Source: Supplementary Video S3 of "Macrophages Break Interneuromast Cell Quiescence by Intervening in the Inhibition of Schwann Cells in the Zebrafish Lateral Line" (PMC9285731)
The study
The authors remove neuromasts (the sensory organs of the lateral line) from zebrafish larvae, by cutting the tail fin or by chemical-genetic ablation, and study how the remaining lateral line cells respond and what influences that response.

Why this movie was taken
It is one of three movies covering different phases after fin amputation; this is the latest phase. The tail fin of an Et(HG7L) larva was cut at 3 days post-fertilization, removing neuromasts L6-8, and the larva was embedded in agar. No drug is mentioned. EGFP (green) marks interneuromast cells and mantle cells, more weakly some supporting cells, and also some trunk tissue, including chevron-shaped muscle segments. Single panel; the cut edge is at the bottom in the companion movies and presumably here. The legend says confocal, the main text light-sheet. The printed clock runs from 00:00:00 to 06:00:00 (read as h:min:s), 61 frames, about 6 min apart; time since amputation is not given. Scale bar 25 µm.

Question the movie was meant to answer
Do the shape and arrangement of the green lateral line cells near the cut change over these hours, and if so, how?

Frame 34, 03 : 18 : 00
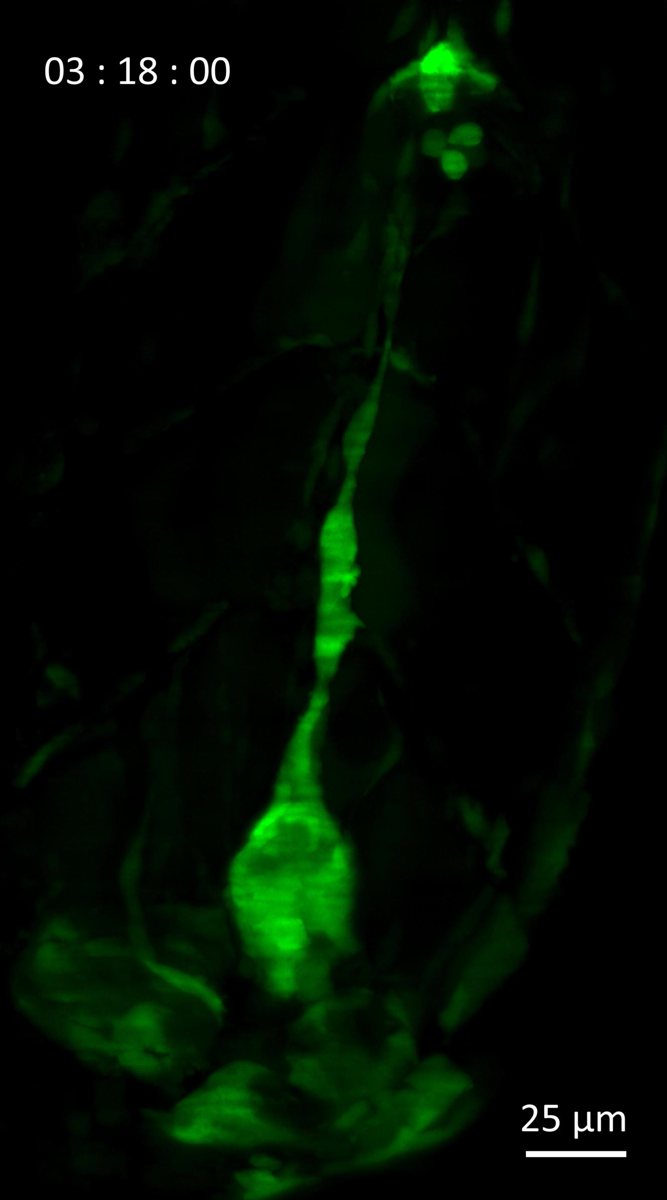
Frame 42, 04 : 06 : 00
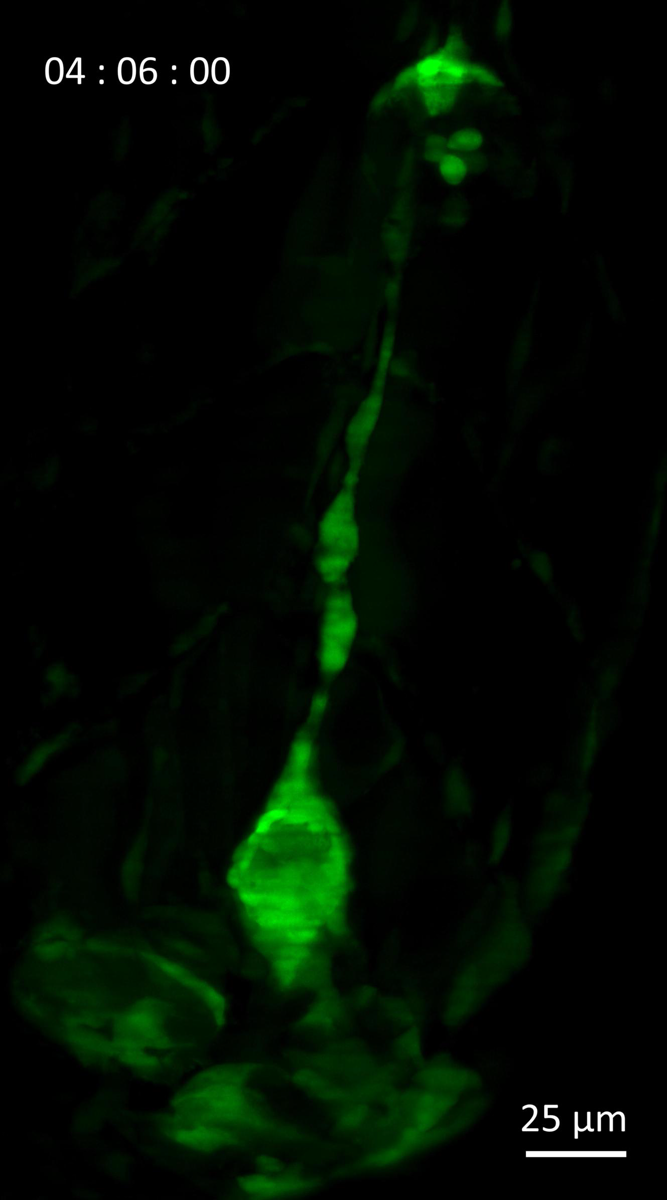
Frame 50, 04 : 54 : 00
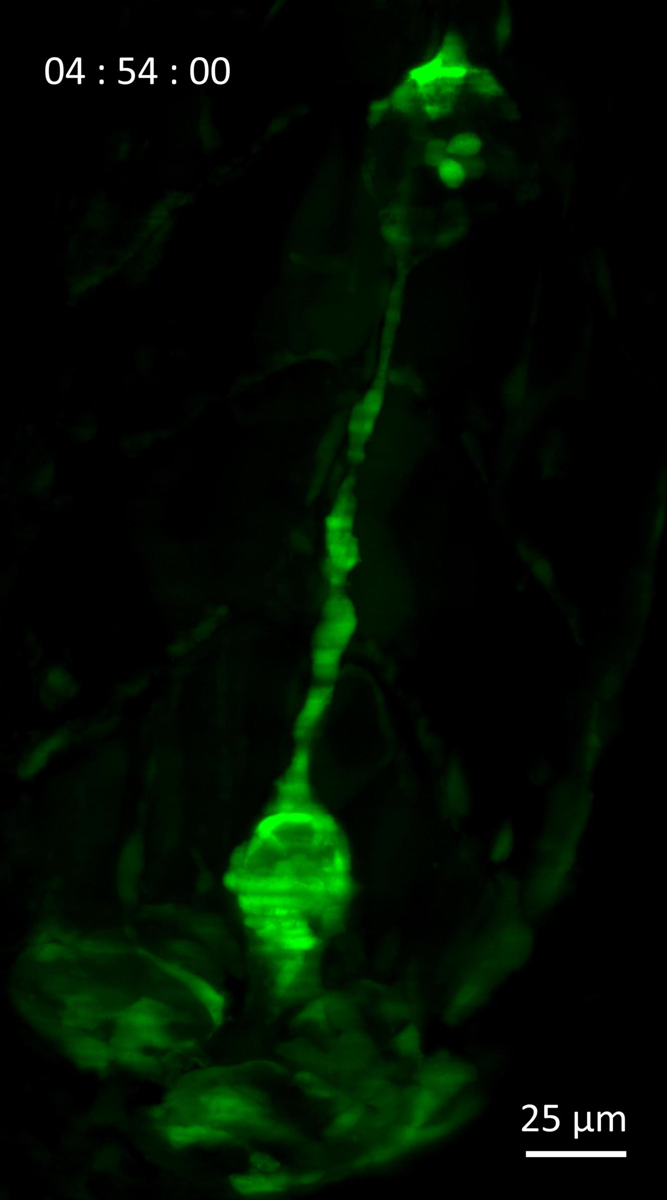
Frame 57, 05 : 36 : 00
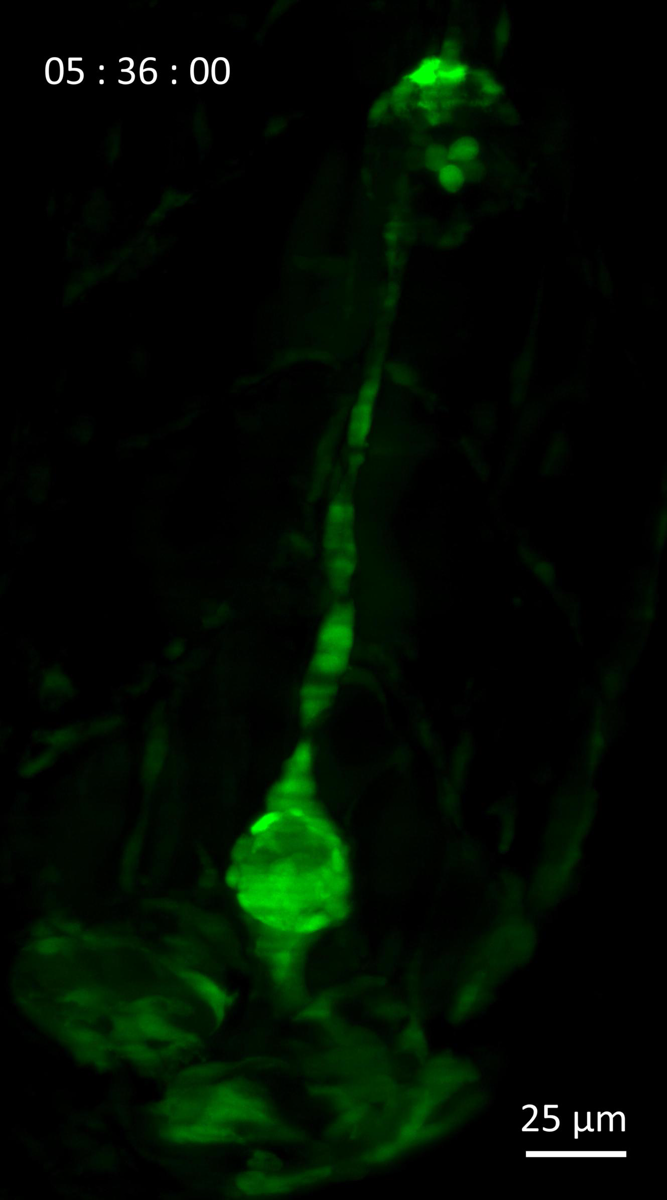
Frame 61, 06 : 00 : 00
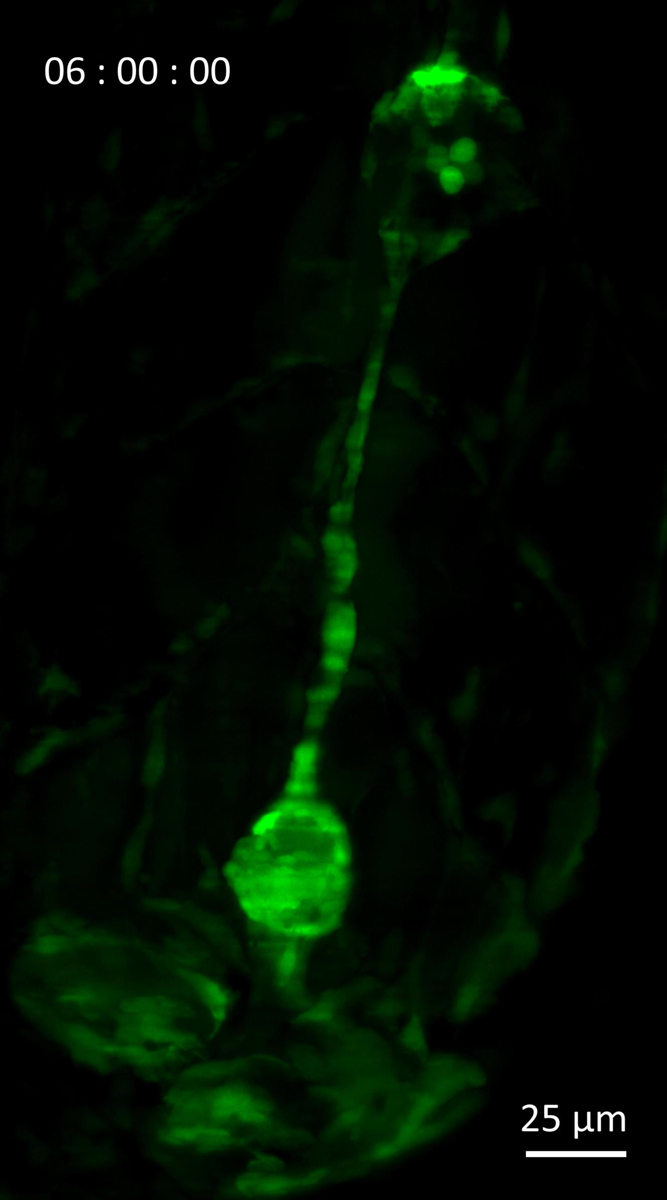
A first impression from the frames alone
The cluster patterns itself asymmetrically: a dim, rimmed domain in the cord-facing half and uniformly bright cells in the wound-facing half. Seen: from about 03:12 a dim area bounded by a bright arc and, by 04:06-04:48, by bright lines on both flanks occupies mainly the cord-facing half. The wound-facing half stays bright and shows a rim only late and patchily. An earlier version of the dim area is visible from about 00:30. Established: in the migrating lateral line primordium, epithelial rosettes mature in trailing regions while the leading zone is less epithelial. Inference: the regenerating mass may keep a similar leading-trailing polarity, with organ identity starting beside the cord and spreading toward the wound. A tilted cluster or uneven depth could give the same picture.

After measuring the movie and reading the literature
Off-centre dim core in a regrowing sense organ
In one fish larva, the dim centre of a regrowing flow-sensing organ lies nearer the surviving cord than the wound, but the measurements do not show its border spreading from cord to wound, and the marker itself is normally brighter on the head side of such organs.

Two tests that the idea needs could not be run: three-dimensional stacks to exclude tilt, and markers of apical focus or supporting-cell identity. A third, the timing of the rim, was run and came out against it.

After the tail is cut, lateral line cells pile up at the end of their cord and round into a new sense organ. The reader saw a dim, rimmed area beside the cord and brighter cells towards the wound. In this one larva that picture is real. The cord half of the core is dimmer than the wound half in 29 of 29 frames from 33 to 61, and in 28-29 of 29 in each of 18 settings. The cord pole has more rim contrast than the wound pole in 28-29 of 29 frames in 12 of 12 settings.

The story of spreading does not hold. The order cord, flank, wound is already there in 9-15 of the first 15 frames. Half-rise times follow that order in only 5 of 12 settings by absolute brightness and 2 of 12 by ratio. The late wound rim is mostly a fall of the wound interior. The dim band exists from frame 1, nearer the middle of the mass, and whether the early core is already lopsided depends on the method. Meanwhile the wound-side tail withdraws.

No other opened movie shows this stage. The phase II cluster is dimmest towards the wound in 5 of 5 sampled frames, which speaks against a general cord-side dimness. The uncut L5 organ is brighter at its head-side pole in 3 of 3 movies, and the paper's own uncut neuromast in Fig S1H also has one brighter pole. A bright cord-side arc may therefore be a habit of the reporter, and oblique viewing may add to it.

The paper reports a ring of mantle cells in this movie and says the rosette is mostly in the middle, though its cartoon draws it nearer the lagging end and the distance X is not plotted. Sánchez and colleagues showed the same event with a similar reporter: the centre loses GFP, the mantle ring keeps it, and surplus cells move on caudally without a primordium. I favour ordinary ring-and-core formation seen off-centre (68%), then tilt alone (22%), primordium-like polarity (7%) and artefact (3%). All of these causes are inferred. What is left as new is the position of a dim core in one organ; stacks from several larvae, or the authors' X divided by length, would settle it.

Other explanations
(1) Tilt or depth alone: symmetric organ seen obliquely. For: L5 in the same field is lopsided and its tail-side rim emerges late; landmarks drift unequally. Against: real rounding and tail withdrawal accompany the change. Cannot be tested in one projection. About 22%. (2) Primordium-like polarity, identity starting beside the cord and spreading to the wound. For: cord rim is first to rise by absolute brightness in 12 of 12 settings; Fig S2C and the S2E cartoon place the rosette nearer the lagging end. Against: full sequence in only 5 of 12 (absolute) and 2 of 12 (ratio) settings, order already present at the start, wound rim does not truly rise at the end; dim band from frame 1; text says rosette mostly in the middle, n=16; no primordium in Sánchez, n=20. About 7%. (3) Illumination, stripe or display artefact: row profiles beside the cluster and clipping counts argue against. About 3%.

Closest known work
Nearest opened: PMC4823859 (Sánchez 2016, passages). Same: interneuromast cells build a neuromast, centre loses ET20:GFP, mantle ring keeps it; with cells on one side only (n=20), surplus distal cells migrate on, no primordium. Differs: no cord-wound position of the core in the passages read. PMC9285731 (source, opened): same movie, ring and rosette reported; off-centre core not discussed. PMC3957165 (passages): Fgf needed for rosettes in intercalary neuromasts; no axial bias in the passages read. PMC12190404 (passages): trailing-first maturation between successive protoneuromasts, not within one organ. PMC7688310, PMC13405218, PMC12190344, PMC10820872: abstracts only. What is left as new: an off-centre dim core in one regenerating organ, n=1.

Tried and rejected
Cord-to-flank-to-wound sequence of the rim: kept in the first draft, rejected after the timing test. Appearance of the dim domain at 03:12: rejected, band present from frame 1. Row banding, clipping, repeated frames. Segmentation dependence of the half difference: sign holds in 18 of 18 settings late, not early. Expectation that the phase II cluster is dim beside the cord: opposite found. Landmark drift as a tilt test: inconclusive. A check returned no output.

